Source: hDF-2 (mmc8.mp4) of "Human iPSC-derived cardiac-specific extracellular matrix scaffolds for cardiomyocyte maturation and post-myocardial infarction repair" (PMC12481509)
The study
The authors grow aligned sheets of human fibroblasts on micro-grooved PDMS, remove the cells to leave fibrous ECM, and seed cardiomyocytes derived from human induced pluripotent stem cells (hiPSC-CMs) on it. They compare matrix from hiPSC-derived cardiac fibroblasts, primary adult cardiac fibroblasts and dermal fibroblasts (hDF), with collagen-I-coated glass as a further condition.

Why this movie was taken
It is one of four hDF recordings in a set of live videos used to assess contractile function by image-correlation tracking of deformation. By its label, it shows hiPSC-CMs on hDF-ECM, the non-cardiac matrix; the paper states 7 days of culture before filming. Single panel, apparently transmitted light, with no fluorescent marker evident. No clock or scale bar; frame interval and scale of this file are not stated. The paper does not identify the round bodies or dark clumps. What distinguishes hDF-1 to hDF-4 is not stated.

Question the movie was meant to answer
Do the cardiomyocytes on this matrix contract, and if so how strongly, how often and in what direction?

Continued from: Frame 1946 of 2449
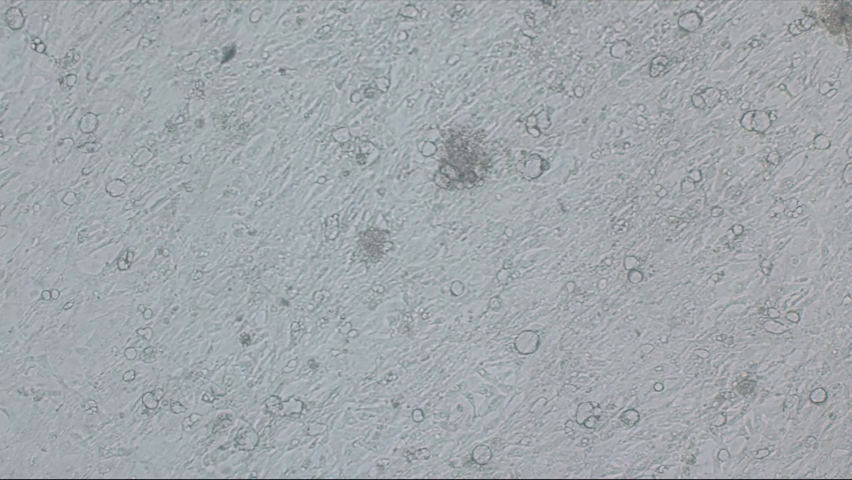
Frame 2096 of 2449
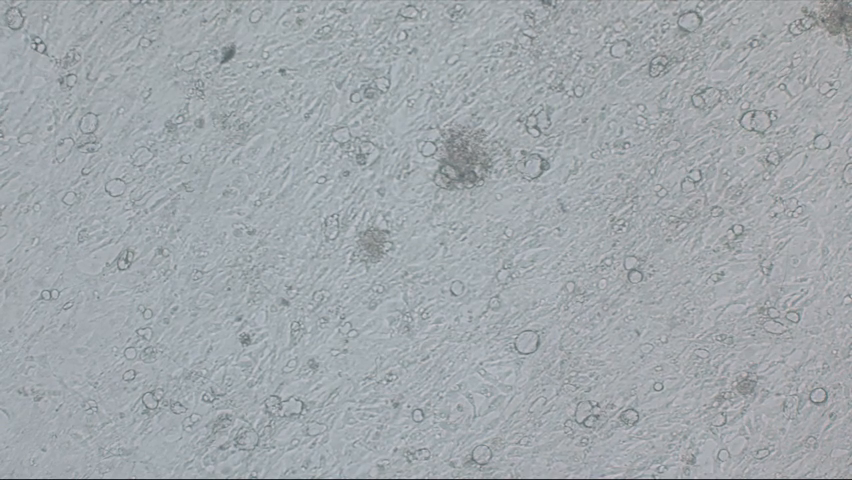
The cardiomyocyte layer contracts three more times, and the last frame catches the late phase of relaxation. The sheet on one side and both central aggregates are back at rest, while the lobed round-body cluster and the band beyond the smaller aggregate still hold most of their displacement.

For a moment, relaxed and contracted tissue lie close together, so the relaxed cells and the matrix between them are probably being stretched. That uneven release would waste some of the sheet's work internally, instead of producing one concerted shortening. Slower calcium clearance or a lower load in the late patches could cause it. The dermal matrix clearly permits regular, coupled beating here, but whether it alters timing or strength can only be judged against the other matrices and their replicates.

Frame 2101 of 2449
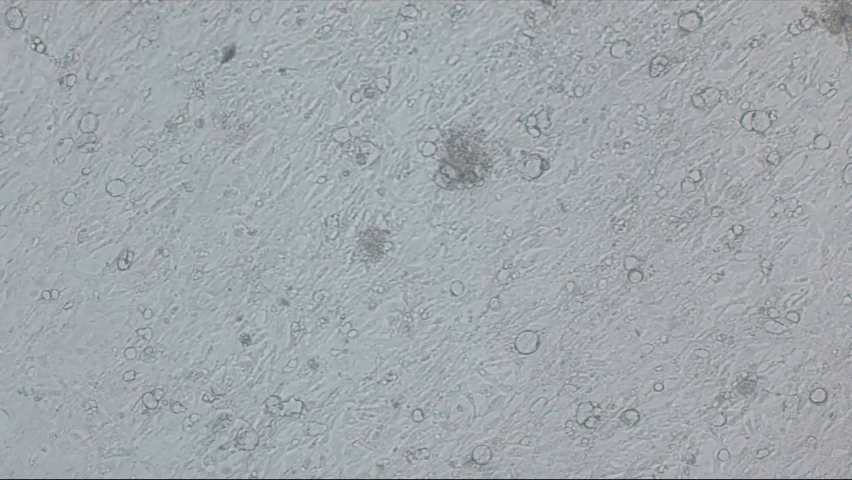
The cardiomyocyte layer completes its relaxation in these five frames. The late patches, the lobed round-body cluster and the band beyond the smaller aggregate, give up nearly all of their remaining displacement and return to rest, joining regions that had already relaxed.

If playback is about 30 frames per second, this final return takes under two tenths of a second. Its abruptness suggests that cross-bridges in the late patches detach nearly together once calcium falls below the level needed to hold troponin active, with elastic recoil of the matrix adding speed. The cell texture also softens slightly across the field, which is probably video compression rather than part of relaxation.

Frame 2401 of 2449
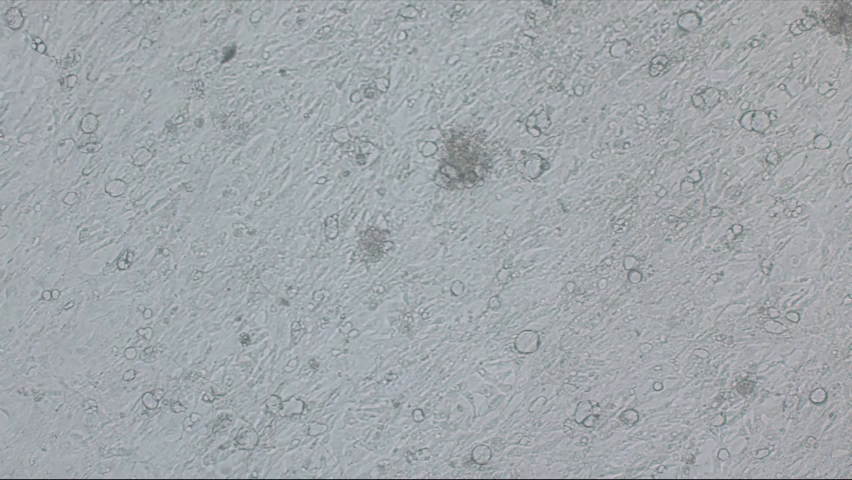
The cardiomyocyte layer beats six more times at the same pace, and the last frame catches it near peak contraction. All the moving patches are close to their maximum displacement: the lobed round-body cluster and the sheet near the opposite corner are pulled in opposing directions, and the large aggregate's granular core is shifted with them.

The recording now spans about eighty seconds if playback is real time at 30 frames per second, and the beat has not failed or become irregular. The study's question therefore has a clear first answer in this field: the cells contract, regularly and with small local shortening. Direction is less simple. Patches pull toward and away from one another, and the prevailing axis crosses the visible diagonal profiles instead of following them, so alignment alone would have predicted it wrongly.

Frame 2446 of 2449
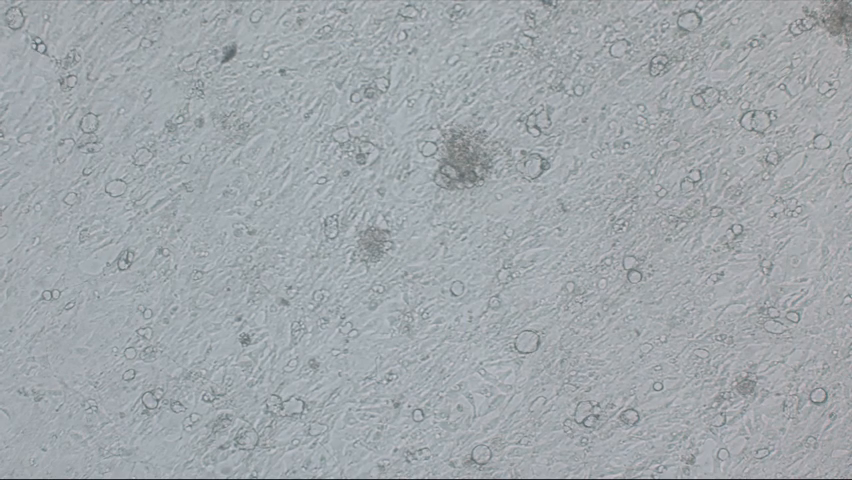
The cardiomyocyte layer relaxes, rests and then contracts again, so the recording ends close to the peak of a beat. In the last five frames the sheet near one corner, the lobed round-body cluster and the large aggregate's granular core all leave their resting positions together, in the same directions as in earlier beats. The upstroke comes about 50 frames after the previous one.

This is the forty-eighth contraction of the recording. Upstrokes average 52 frames apart, with a spread of about three that is close to the timing precision available, or about 1.7 seconds and 35 beats per minute if playback is real time at 30 frames per second. The layer is therefore automatic, regular and well coupled, with weak visible shortening. Low force, near-isometric loading and dilution by non-muscle cells could each keep shortening small; calcium imaging and a traction measurement would be needed to separate them.

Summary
HiPSC-derived cardiomyocytes beat when an action potential admits calcium, the sarcoplasmic reticulum releases more, and myosin pulls on actin until calcium is cleared. Gap junctions spread the excitation, while integrins pass force to the matrix. Here, a nearly continuous layer with mostly diagonal profiles lies among dense aggregates and round bodies on dermal-fibroblast matrix.

The layer beats throughout. It contracts 48 times in 2,449 frames, with upstrokes 52 ± 3 frames apart (about 1.7 seconds, or 35 beats per minute, if playback is real time at 30 frames per second). Shortening develops within about five frames, nearly together across the field, and relaxation is complete about twenty frames after onset, leaving a longer rest. Patches move in opposing directions by up to about one-twentieth of a round body's diameter. The central aggregates return early, whereas the lobed round-body cluster and the band beyond the smaller aggregate stay contracted longest. Resting positions and amplitude hold steady, with no contracture, creep or detachment.

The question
The movie answers whether the cells contract: they do, spontaneously, regularly and with the same beats across the field. Rate is about one beat per 52 frames; the true frame interval is not stated. Strength is small: estimated local shortening is mostly under 1%, reaching about 1–2% in the strongest patches, depending on how finely it is averaged. On matrix from hiPSC-derived cardiac fibroblasts, another study reported a maximum principal strain near 0.005 and about 3.3 seconds per beat (PMC10669368). The prevailing movement lies about 65 degrees from the visible profiles, although patches vary. Force cannot be read without scale and stiffness. Another dermal-matrix recording (hDF-3), one hiPSC-derived matrix recording (hpsc-1) and one collagen recording (collagen-1) also move rhythmically, about every 49, 54 and 56 frames, whereas hDF-1 is irregular. Single fields like these cannot show an effect of the matrix.

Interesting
1. The sheet moves and shortens more across than along the visible profiles. These may be fibres or stromal cells, or opposing patches may pull the sheet sideways. I am fairly sure of the measured axis, unsure of the cause. Sarcomere and fibronectin staining of the filmed field would test this.

2. Patches start together but relax at different times, and the large aggregate's core swings slightly past rest while its neighbours stay contracted. Regional calcium clearance or passive pulling could explain it; I am fairly sure of the pattern, though the swing is tiny. Calcium imaging with dense tracking would separate them.

3. The round bodies ride with the beats and keep their outlines from start to end. Stable vacuoles, fluid-filled blisters or rounded cells fit better than active blebs; I am moderately sure of the persistence, unsure of the identity. Membrane, nuclear and viability dyes could distinguish them.

4. Elongated profiles fan out from the aggregates, cutting across the common axis in places. Local tension or crowding may override matrix guidance, or stromal cells may be growing out. Staining for cardiac troponin T and vimentin, plus time-lapse from seeding, could test this.

